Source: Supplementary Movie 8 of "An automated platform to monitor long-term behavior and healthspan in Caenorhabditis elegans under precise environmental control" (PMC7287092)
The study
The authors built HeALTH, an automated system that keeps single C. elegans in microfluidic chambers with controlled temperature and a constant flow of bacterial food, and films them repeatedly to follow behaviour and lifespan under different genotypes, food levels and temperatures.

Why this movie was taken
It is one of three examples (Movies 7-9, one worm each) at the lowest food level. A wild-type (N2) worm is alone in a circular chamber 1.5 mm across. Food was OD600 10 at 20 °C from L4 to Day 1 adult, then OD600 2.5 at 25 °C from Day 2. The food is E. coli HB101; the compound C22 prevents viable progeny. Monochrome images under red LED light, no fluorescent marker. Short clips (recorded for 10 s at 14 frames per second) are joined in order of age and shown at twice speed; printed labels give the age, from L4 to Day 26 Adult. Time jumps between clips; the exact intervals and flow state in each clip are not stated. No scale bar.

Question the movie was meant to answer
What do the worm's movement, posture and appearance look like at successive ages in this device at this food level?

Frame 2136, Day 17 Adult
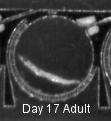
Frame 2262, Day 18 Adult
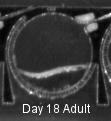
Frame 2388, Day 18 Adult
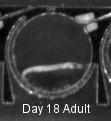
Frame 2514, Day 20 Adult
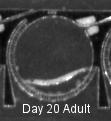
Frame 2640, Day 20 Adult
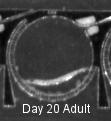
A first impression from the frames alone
Late posture may be a passive sag: the body spans the chamber crosswise, mostly bowed toward the lower wall. Seen: young postures lie in many orientations and bend both ways. From Day 17 the worm usually lies across the chamber with its ends at or near opposite side walls and its main bow toward the lower wall where deposits collect (Days 17, 19, 20, 21, 25, 26). Day 12 along the wall may be an early case; Day 18 and the sharp bend of Days 22-24 are exceptions. On Day 19 the body sinks the same way without a travelling wave. Inference: a flexible body held at its ends and pushed by flow would take this shape, so curvature here may report body stiffness and muscle tone rather than neural posture. If so, late posture scores partly measure flow mechanics.

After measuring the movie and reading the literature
Oldest worms rest low, bowed toward drain side
In the last five clips of each of five wild-type worms, 21 of 25 bodies were bowed toward the lower, drain side of the chamber, but younger worms lying in the same place bowed the same way, so whether fluid flow, the round wall or a limp body causes it cannot be decided from these movies.

The first reader saw an old worm lying crosswise low in its chamber, bowed toward the lower wall, and proposed a limp body held at its ends and pushed by flow. The cause cannot be settled here, because no clip with flow stopped or reversed exists, and the tests that could be run do not favour it clearly.

The posture is real. On Days 17-26 nine of ten clips bow down and none up; nine of ten chords are near horizontal, against one of fifteen earlier. Day 19 shows a steady sinking without a wave. The ends are not always at the walls, Day 18 moves upstream, and Days 22-24 are kinks.

Five other worms were measured. Downward bow dominates the last five clips in Movies 9, 1 and 2 (5, 5 and 4 of 5). In Movie 7 only 2 of 5 bow clearly down, but all 5 lean toward its comb. The daf-2 worm is split 2 to 2. Over five wild-type worms this is 21 of 25 down, 1 up.

Food particles gave flow direction: in all 38 clips with a detectable signal (of 89) the first-lag shift was down and toward the comb, mirrored in right-comb chambers. Along that direction 24 of 25 final wild-type clips bow downstream, against 28 versus 25 earlier. Yet the sideways part of the flow, the only part that separates flow from 'down', predicts poorly: outside Movie 7 the lean is 6 toward and 5 away, the other right-comb worm shows none, and in Movie 2 the body sits on the wrong side. Younger wild-type worms lying in the downstream half also bow downstream, 23 versus 6. Hence wall shape at the resting place explains the sign about as well. Motionless worms sometimes hold upstream bows.

What is seen: late wild-type bodies rest toward the outlet side, bowed outward. What is inferred: flow helps carry them there. What is untested: stiffness, muscle tone, and bending by drag. Some last clips may show corpses; the nearest opened paper describes corpses as limp, with length changes at death.

The source paper describes flow as a stimulus; its figures for these conditions plot lifespan, movement, speed and frequency, and not late posture. Its amplitude example nears zero at death, so serious contamination of posture scores is not shown. This is mainly a caution for perfused chambers. Stopping or reversing flow on immobile and freshly killed worms would decide.

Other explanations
A. Wall accommodation at the outlet side without fluid bending (about 50%). For: the matched-position result above; downstream and outward bow correlate at r = 0.80. Against: many arcs lie well off the wall (chord midpoints mostly 0.28-0.58R), so contact along the body is absent.
B. Active or retained muscle posture (dominant for Day 18, Days 22-24 and the daf-2 worm; about 25% for the arcs). For: motionless bodies can hold upstream bows (Movie 2 Days 18-19, Movie 9 Day 17, daf-2 Days 24-25 and 28); still daf-2 clips in the downstream half are 3 downstream, 6 upstream. Against for the arcs: wild-type final clips are almost all one sign.
C. Death and corpse changes (contribute, about 50%). For: several last clips are motionless; Movie 7 measured length rises from 52 to 83 px over Days 20-23, compatible with re-lengthening after death contraction (PMC5863043). Against: that length may be under-measured while the body lay against the wall; death time is not given.
D. Gravity sag (<5%): the camera is overhead on a horizontal chip.
E. Crop or codec artefact: rejected; shapes recur over separate clips and worms.

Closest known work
PMC5863043 (opened by keyword) is nearest: it says C. elegans corpses when handled appear limp and floppy, suggesting collapse of the hydrostatic skeleton, and reports transient shortening then re-lengthening at death. Same: passive body around death. Differs: no perfusion, wall or bow direction. PMC6834590 (opened by keyword): sleep posture in microfluidic chambers is more curved and gentle flow increases sleep; same: chamber conditions affect inactive worms; differs: active sleep, no ageing. PMC7530743 and PMC6778082 (lifelong chip culture) were seen in search results only, not opened. PMC7287092 (source, opened): no mention found. What is left as new: the count of drain-side bows in final clips with tracer-based flow direction; the cause is not established. Search was limited to open papers, titles and abstracts.

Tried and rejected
My earlier statement that the arc flips in mirrored chambers is withdrawn: it holds in 1 of 2 right-comb worms (Movie 7: 5 of 5 last clips; Movie 1: 0 of 5).
Plain tracer correlation was dominated by zero shift in many clips; the antisymmetric version with shuffled null replaced it, and 51 of 89 clips still gave no usable peak. Flow speed not reported because shift did not scale with lag.
Strict wedging across the chamber: not supported; chord midpoints are usually upstream of the predicted jammed position (Movie 9 Day 23, 0.28 versus 0.53R), with exceptions such as main Day 26 (0.45 versus 0.50R) and Movie 7 Days 19-20.
Chord perpendicular to flow: fails; late medians 33-80 deg across worms, and no rise in three worms (main 66 to 52, Movie 1 40 to 34, Movie 2 53 to 33).
Immobility sets the sign: not shown; moving clips in the downstream half also bow downstream, 22 versus 5, all six worms; still clips 33 versus 9.

